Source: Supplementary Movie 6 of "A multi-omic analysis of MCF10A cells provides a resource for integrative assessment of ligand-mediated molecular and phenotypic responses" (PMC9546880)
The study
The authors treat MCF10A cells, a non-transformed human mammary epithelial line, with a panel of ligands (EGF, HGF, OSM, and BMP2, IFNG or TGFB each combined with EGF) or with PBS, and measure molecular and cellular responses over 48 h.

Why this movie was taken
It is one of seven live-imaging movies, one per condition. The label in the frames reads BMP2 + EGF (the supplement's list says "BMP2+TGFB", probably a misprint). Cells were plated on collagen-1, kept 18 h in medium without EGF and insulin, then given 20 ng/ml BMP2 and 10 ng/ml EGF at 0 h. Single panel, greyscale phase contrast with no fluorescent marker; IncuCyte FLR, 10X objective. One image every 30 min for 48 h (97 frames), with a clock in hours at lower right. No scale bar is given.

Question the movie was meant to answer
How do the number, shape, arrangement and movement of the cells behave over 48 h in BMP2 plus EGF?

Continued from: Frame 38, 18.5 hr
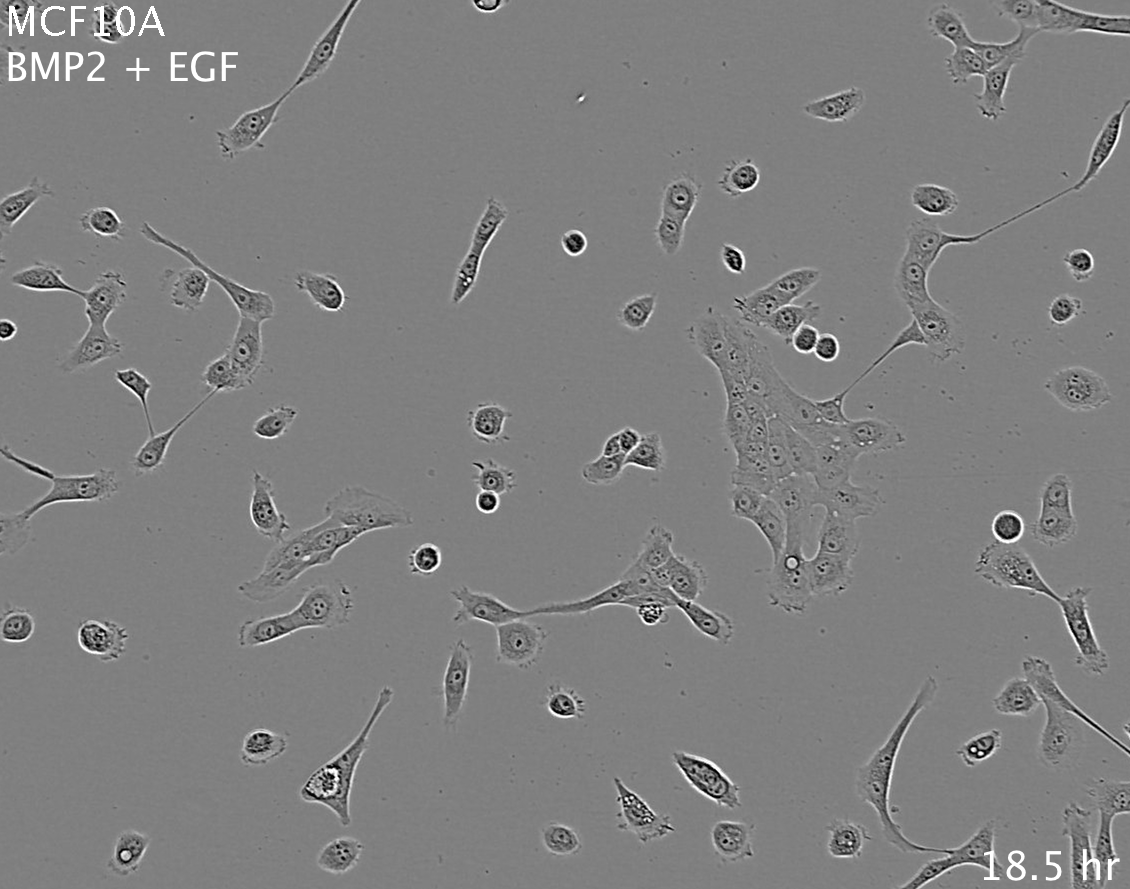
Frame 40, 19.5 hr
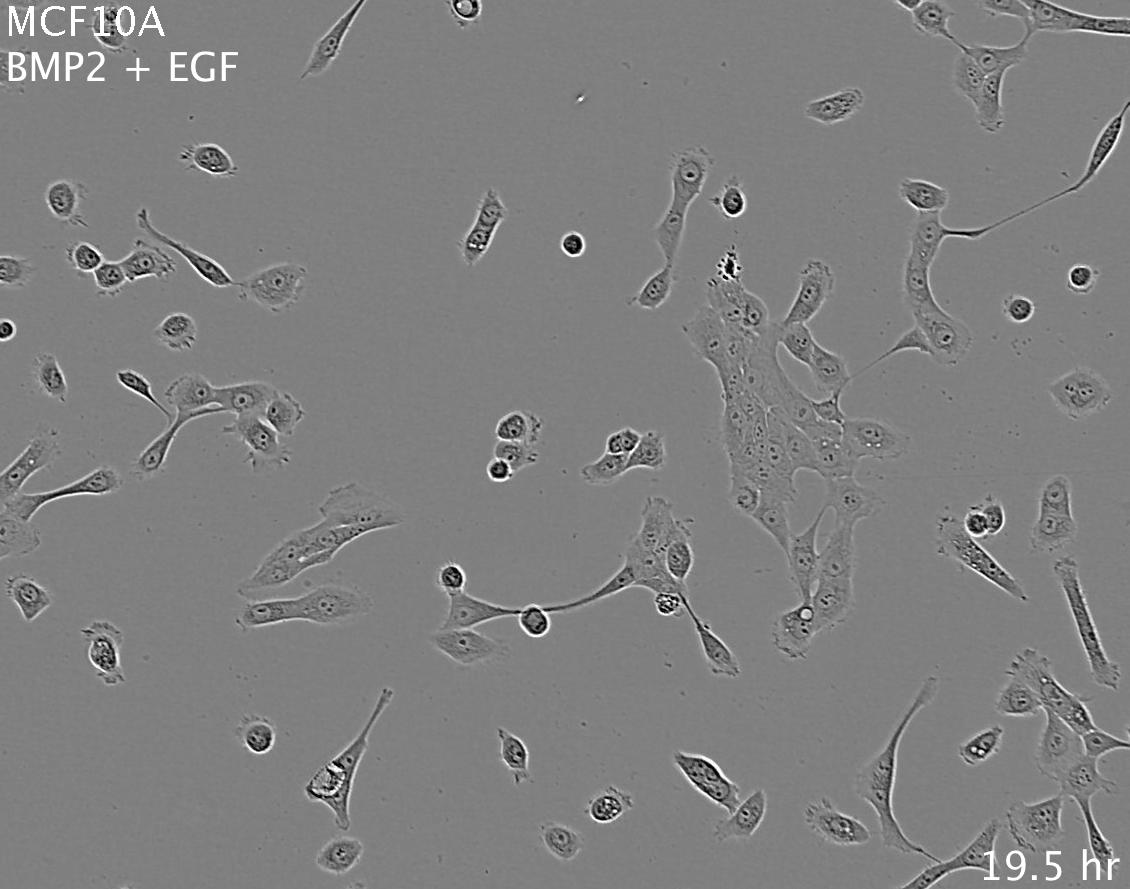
Recruitment now outpaces separation: in one hour, single cells join several groups. The trio reaches the largest island's top edge by 19 h, and the two new daughters beside it flatten and line its flank by 19.5 h, showing how quickly postmitotic cells regain adhesion. In the left chain, two single cells dock one after the other while its drawn-out end cell lets go and meets a different neighbour, so cells still swap partners. Single cells also extend the upper pair and the arched group.

The round cell above the vacuolated doublet at right was in mitosis: two daughters are present by 19 h and remain together. That doublet's own thread breaks, and its upper cell shortens, then re-elongates. A cell under the arched group's bridge rounds up by 19.5 h, possibly entering mitosis.

Death occurs alongside growth: a small single cell becomes ragged by 19 h and looks fragmented at 19.5 h, when it lies against the island's top, probably through apoptosis. The thread to the tethered chain is thinning and may soon fail.

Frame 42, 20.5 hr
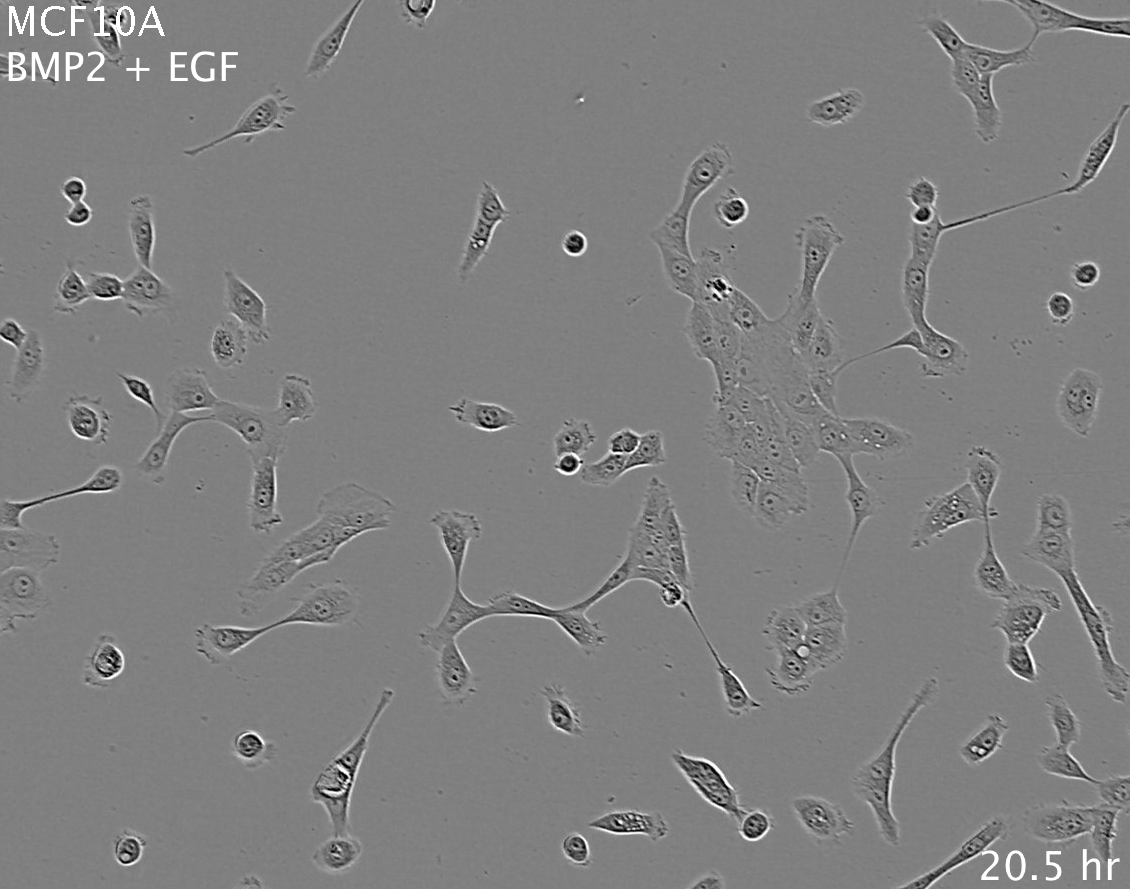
The largest island now pulls apart at its cleft: its lower lobe draws out by 20 h, and by 20.5 h a compact cluster hangs from a spindle-shaped cell by one thread. Traction by the departing group has probably concentrated on this narrow junction, turning outgrowth into near-fission. At the opposite end, the short chain fuses with the sheet, while debris from the dying cell sits over the island; engulfment is possible but unproven.

The round cell under the arched group's bridge was in mitosis: two flattened daughters are present by 20 h and extend the bridge. Two small round cells on that group's flank suggest another division, and the tethered chain's top cell rounds, then divides by 20.5 h. Both its tether and the island thread hold, the latter despite my forecast.

The daughters near the vacuolated cell part but stay tethered, the lower-right group disperses, and one left-chain cell detaches, rounds, then re-docks elongated, so contact loss is reversible within an hour.

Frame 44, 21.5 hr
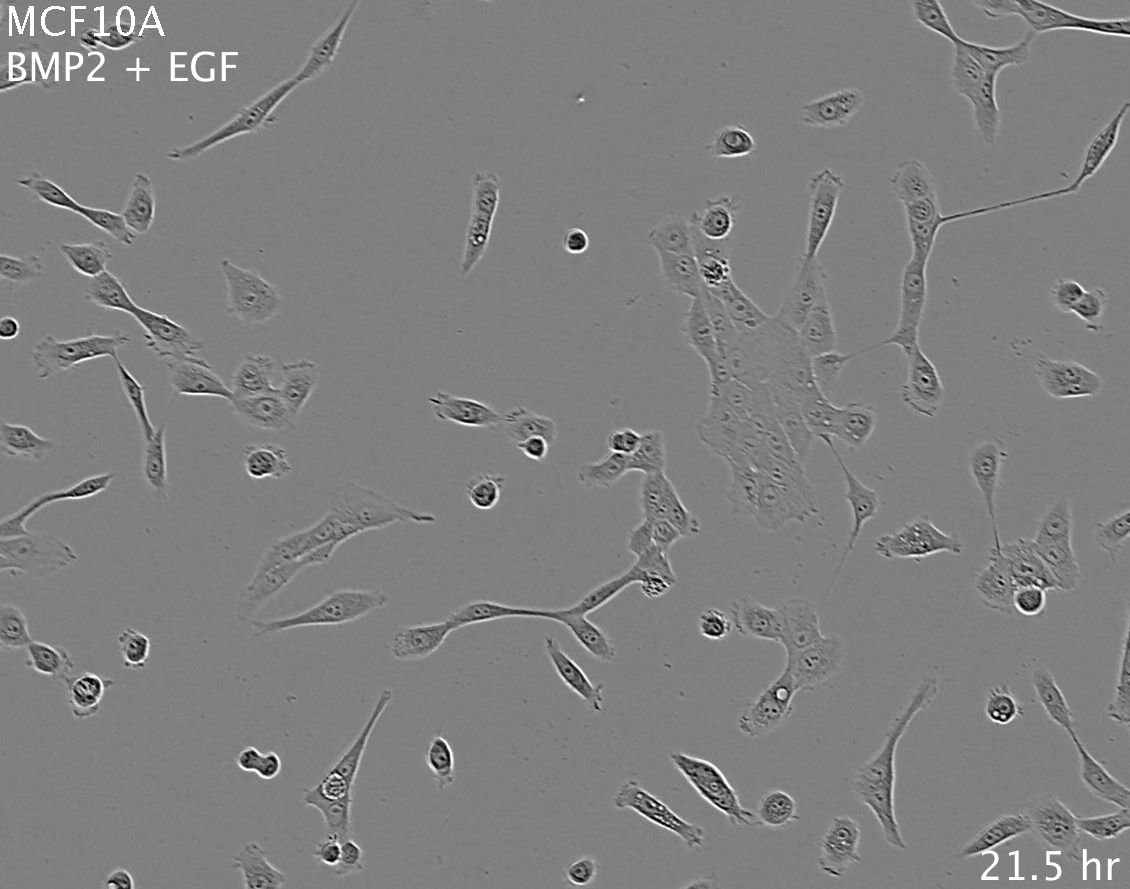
Traction now draws contacts out into threads, some of which fail while others hold. The largest island's departed cluster opens into an arc but stays tied to the spindle cell: their thread is barely visible at 21 h, yet reaches the cluster at 21.5 h, so the fission is not complete. The arched group's lower tether does snap by 21 h; its end cell briefly touches this cluster, then rounds with spikes. A stretched lower-left doublet parts too, and one cell apparently rounds, again consistent with actomyosin recoil.

The arched group sheds two cells from its far end but fuses at its peak with the small cluster above, so it is rewired rather than simply scattered. The long tether and the thinning island thread both hold.

Two round cells become daughter pairs by 21.5 h, one beneath the vacuolated spindle. A flattened cell in the lower-right cluster becomes smooth and bright, probably entering mitosis. Two round cells at right merely meet, mimicking division.

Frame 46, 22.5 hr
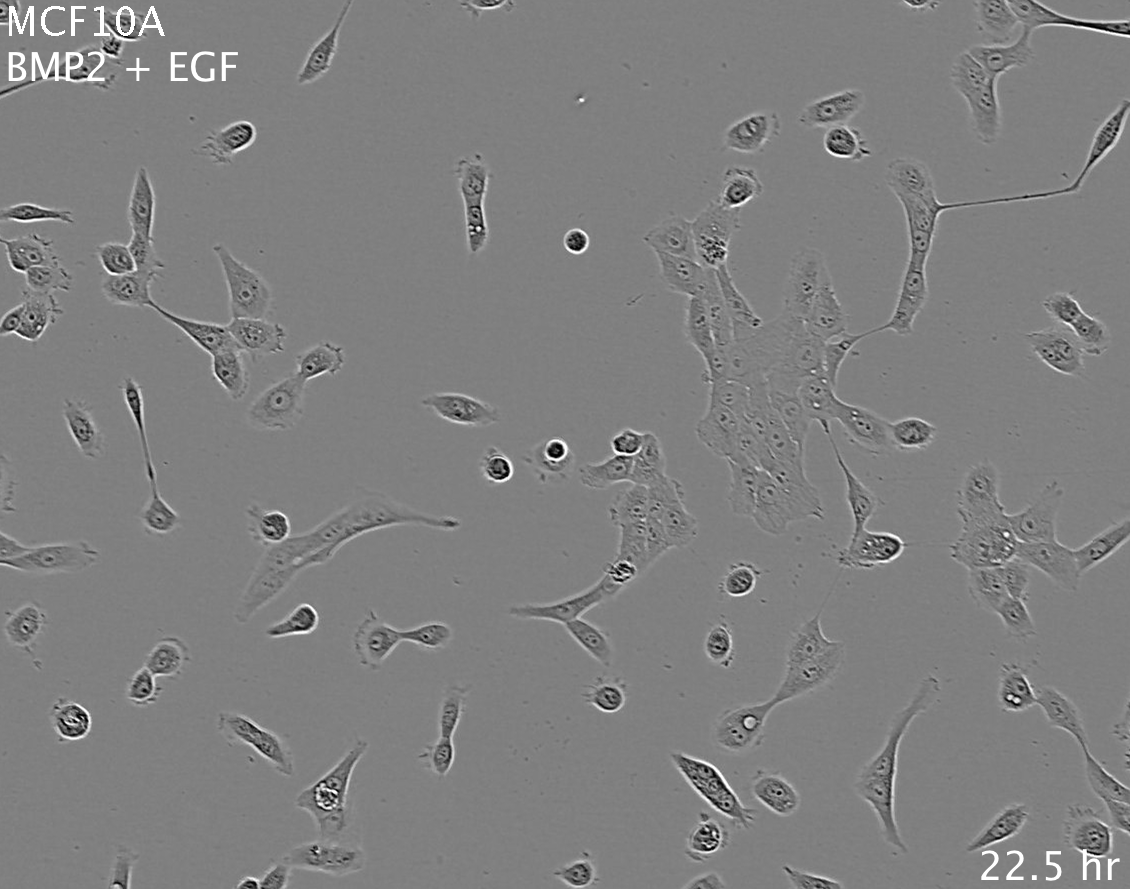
Traction now moves cells between groups as well as freeing them. The arched group's bridge snaps between 22 and 22.5 h, and its two outer cells draw together as a pair while the stump stays extended. The upper-left spindle doublet also parts, its lower cell rounding with spikes. The left chain loses its end cell.

The tethered chain's lowest cell leaves and docks on an outgrowing island cell. Their thread now looks short and thick, contrary to my forecast of failure, probably because cells advanced along it and reinforced the contact. A migrating cell reaches the lower-right cluster at 22 h, then retracts onto the island's spindle cell. The thin strand from there to the departed cluster still holds, stretched but unbroken.

The bright cell in the lower-right cluster was in mitosis: two daughters appear by 22 h and flatten by 22.5 h. A single cell near the lower spindle also divides, its daughters elongating within 30 min.

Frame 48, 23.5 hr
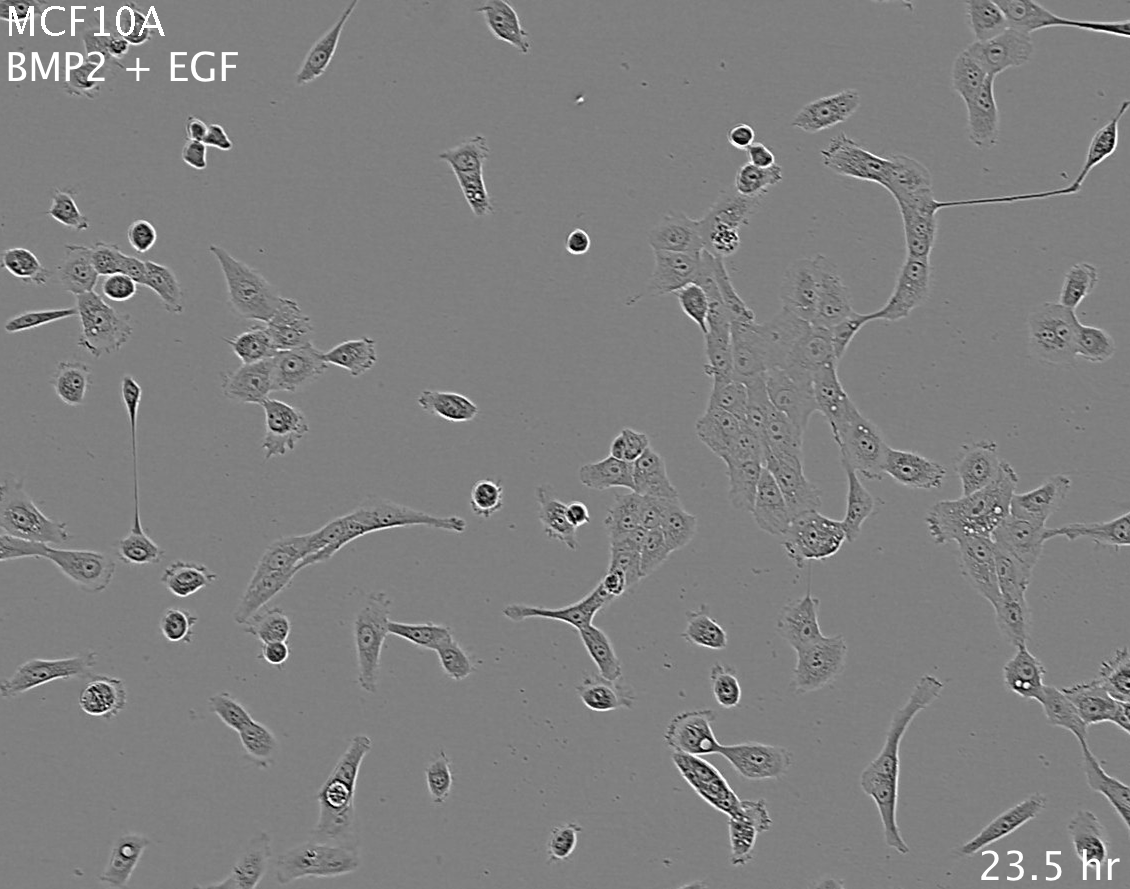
Partner exchange now feeds recruitment, because cells freed by traction soon find new neighbours. A stretched lower pair snaps after 23 h and its upper cell docks on the doublet above. A cell leaves the spindle-shaped trio and joins the cluster above by 23.5 h. That cluster has lost its thread to the left chain but absorbs a nearby pair. The tethered chain gains a single cell, and the lower-right cluster links to the chain below it. The cell on the largest island's outgrowth swings back onto the sheet's lower edge, while the faint strand to the departed cluster persists. That cluster sheds its vacuolated cell.

Divisions continue in the left chain, below the trio and above the island's top. Near the upper left, a single rounded cell is replaced by three small bodies by 23.5 h. This suggests a tripolar mitosis, though an arriving cell or fragmentation cannot be excluded. A bright cell on the island's left flank may be rounding for mitosis.

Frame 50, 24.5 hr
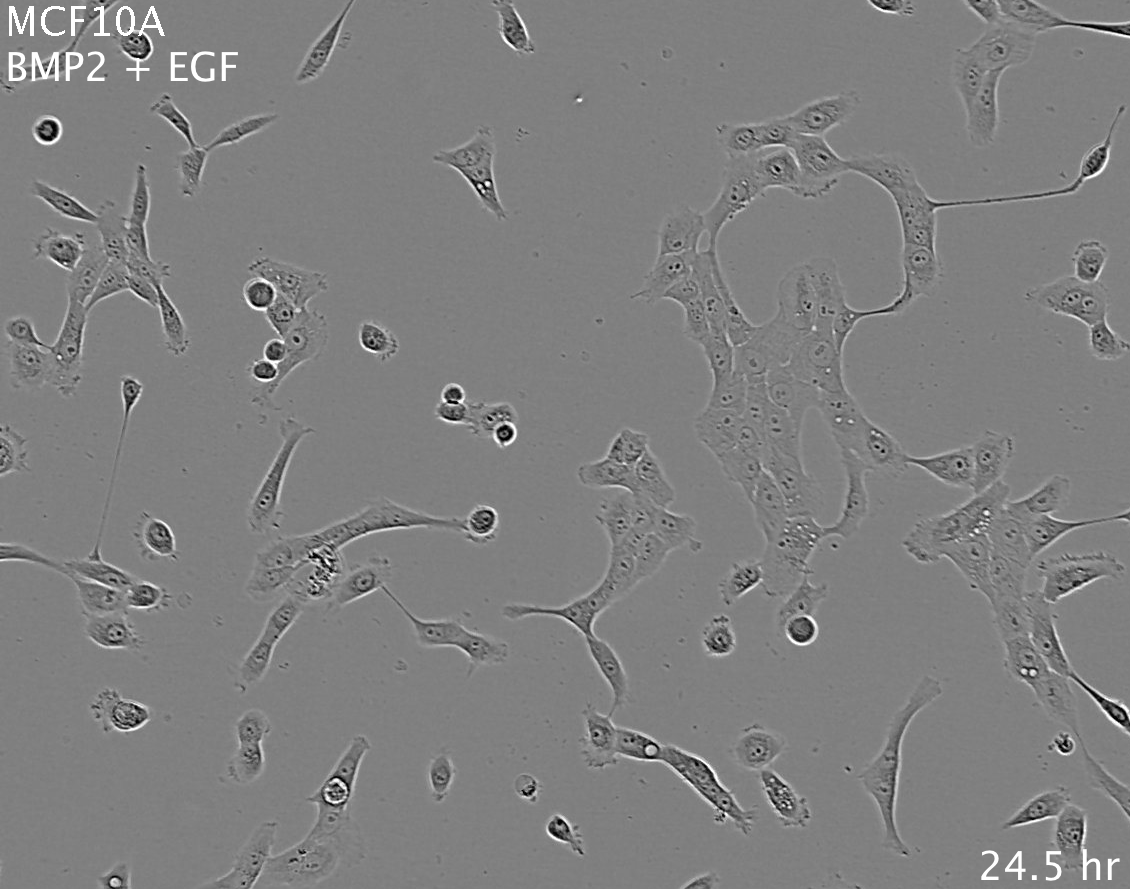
Spreading daughters and migrating cells now bridge gaps between groups, turning separate branches into a network. The small cells above the largest island flatten and meet the tethered chain by 24.5 h, closing a ring around cell-free substrate; the long tether still holds. An outgrowing cell apparently links the island to the right-hand cluster, and the central column's tail reaches the chain below. The departed cluster's strand shortens, and by 24.5 h its upper cell meets the island's lower edge while its lower cell rounds, so the near-fission ends in re-contact. Such repeated capture suggests that renewed cadherin contact can offset EGF-driven dispersal.

The three bodies near the upper left elongate while still joined at one point, supporting three viable daughters, possibly from tripolar mitosis, over fragmentation. The bright cell on the island's left flank apparently divided by 24 h, and its daughters flatten into the sheet. A left-centre single cell rounds at 24 h and divides by 24.5 h, when a cell carrying a small bright sphere migrates up to its daughters.

Exchange continues: the upper-left cluster sheds two cells while another divides within it. A coarse, ragged cell appears beside the spindle trio at 24 h, probably dying. Debris above the island has disappeared, but engulfment and detachment remain indistinguishable.

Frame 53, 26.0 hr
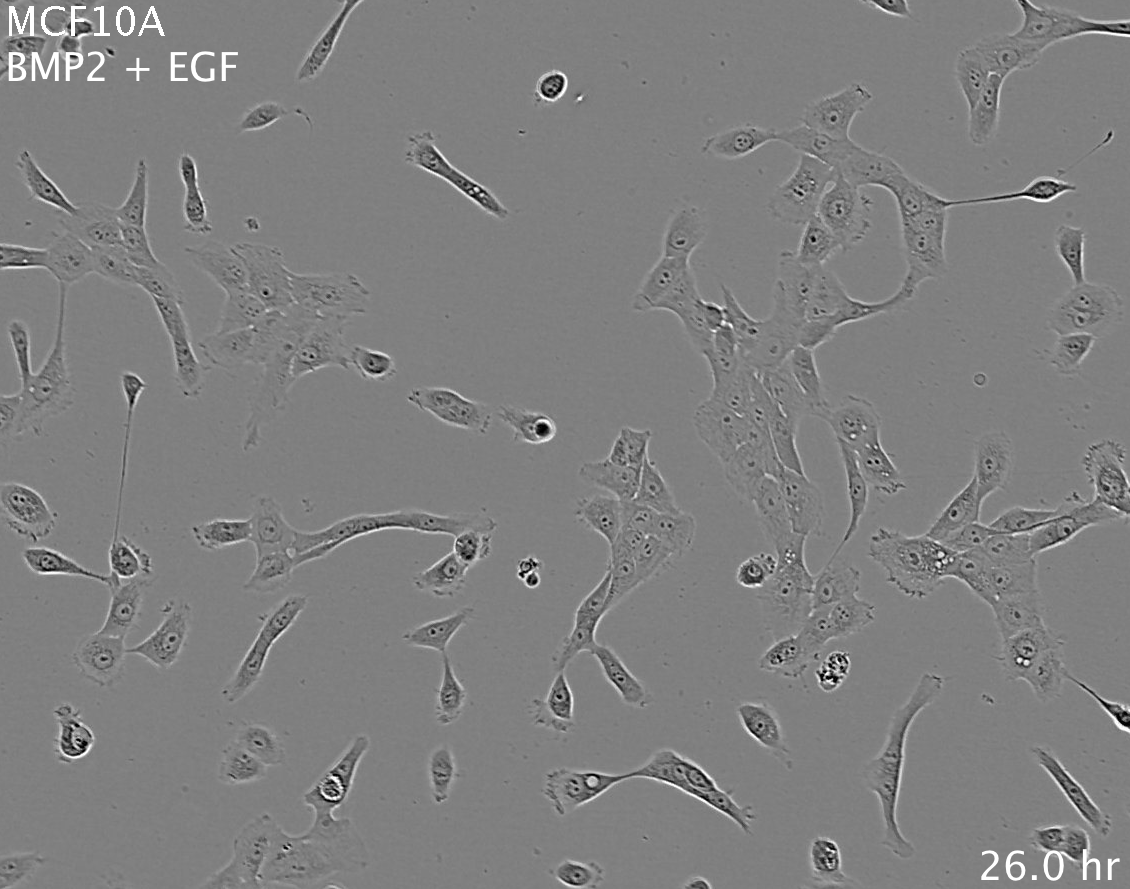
The network remains provisional: the ring above the largest island opens on its left by 25 h, but its freed cells spread inward and reach the sheet's central peak by 26 h, so migration replaces one contact with another. The island's link to the right-hand cluster thins and snaps. The lower chain's end cell leaves it and hangs from the central column, whose side protrusion retracts. The spindle on the long tether releases its opposite end, leaving a small fragment, and moves toward its chain. That tether has therefore outlasted the cell's far matrix anchor.

Proliferation feeds new sheets: round cells in the left-centre cluster flatten within 30 min, and it becomes a broad island by 26 h. The round cell of the once-departed cluster apparently divides, its daughters joining the largest island's lower edge; another division follows at lower right. Of the three possible tripolar daughters, one leaves while two stay joined, supporting viability.

The ragged body beside the spindle trio vanishes as others appear elsewhere, so dead cells may drift and resettle.

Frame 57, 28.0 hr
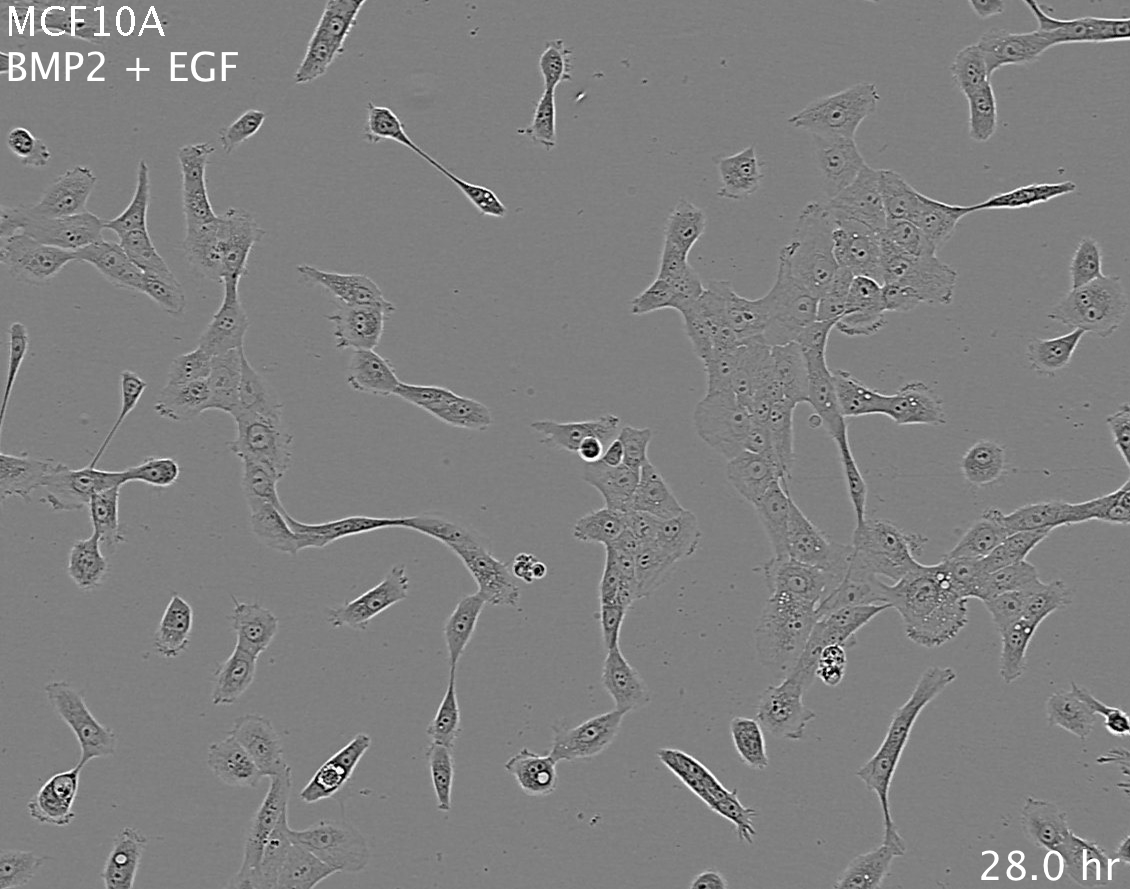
The groups are now reorganising and joining into longer strands. The left-centre cluster keeps its broad-sheet form only briefly: by 27 h it joins the elongated pair above, and by 28 h it has narrowed into a column docked on the spindle trio below, having shed cells on its right. Directed migration along neighbours probably drives this faster than proliferation could. A cell from the tethered left group bridges to that same trio from 26.5 h, but lets go by 28 h and shortens back.

The largest island regains the right-hand cluster by 26.5 h, and the contact broadens, so the earlier snap was only temporary. Cells spread into the ring's gap until it is mostly sheet, while the spindle and chain almost close their long tether.

The vacuolated lower-left cell contacts the tethered group at 26.5 h and parts with one of its members, remaining competent to adhere. A round top cell divides by 27 h; its daughters elongate within 30 min, still joined.

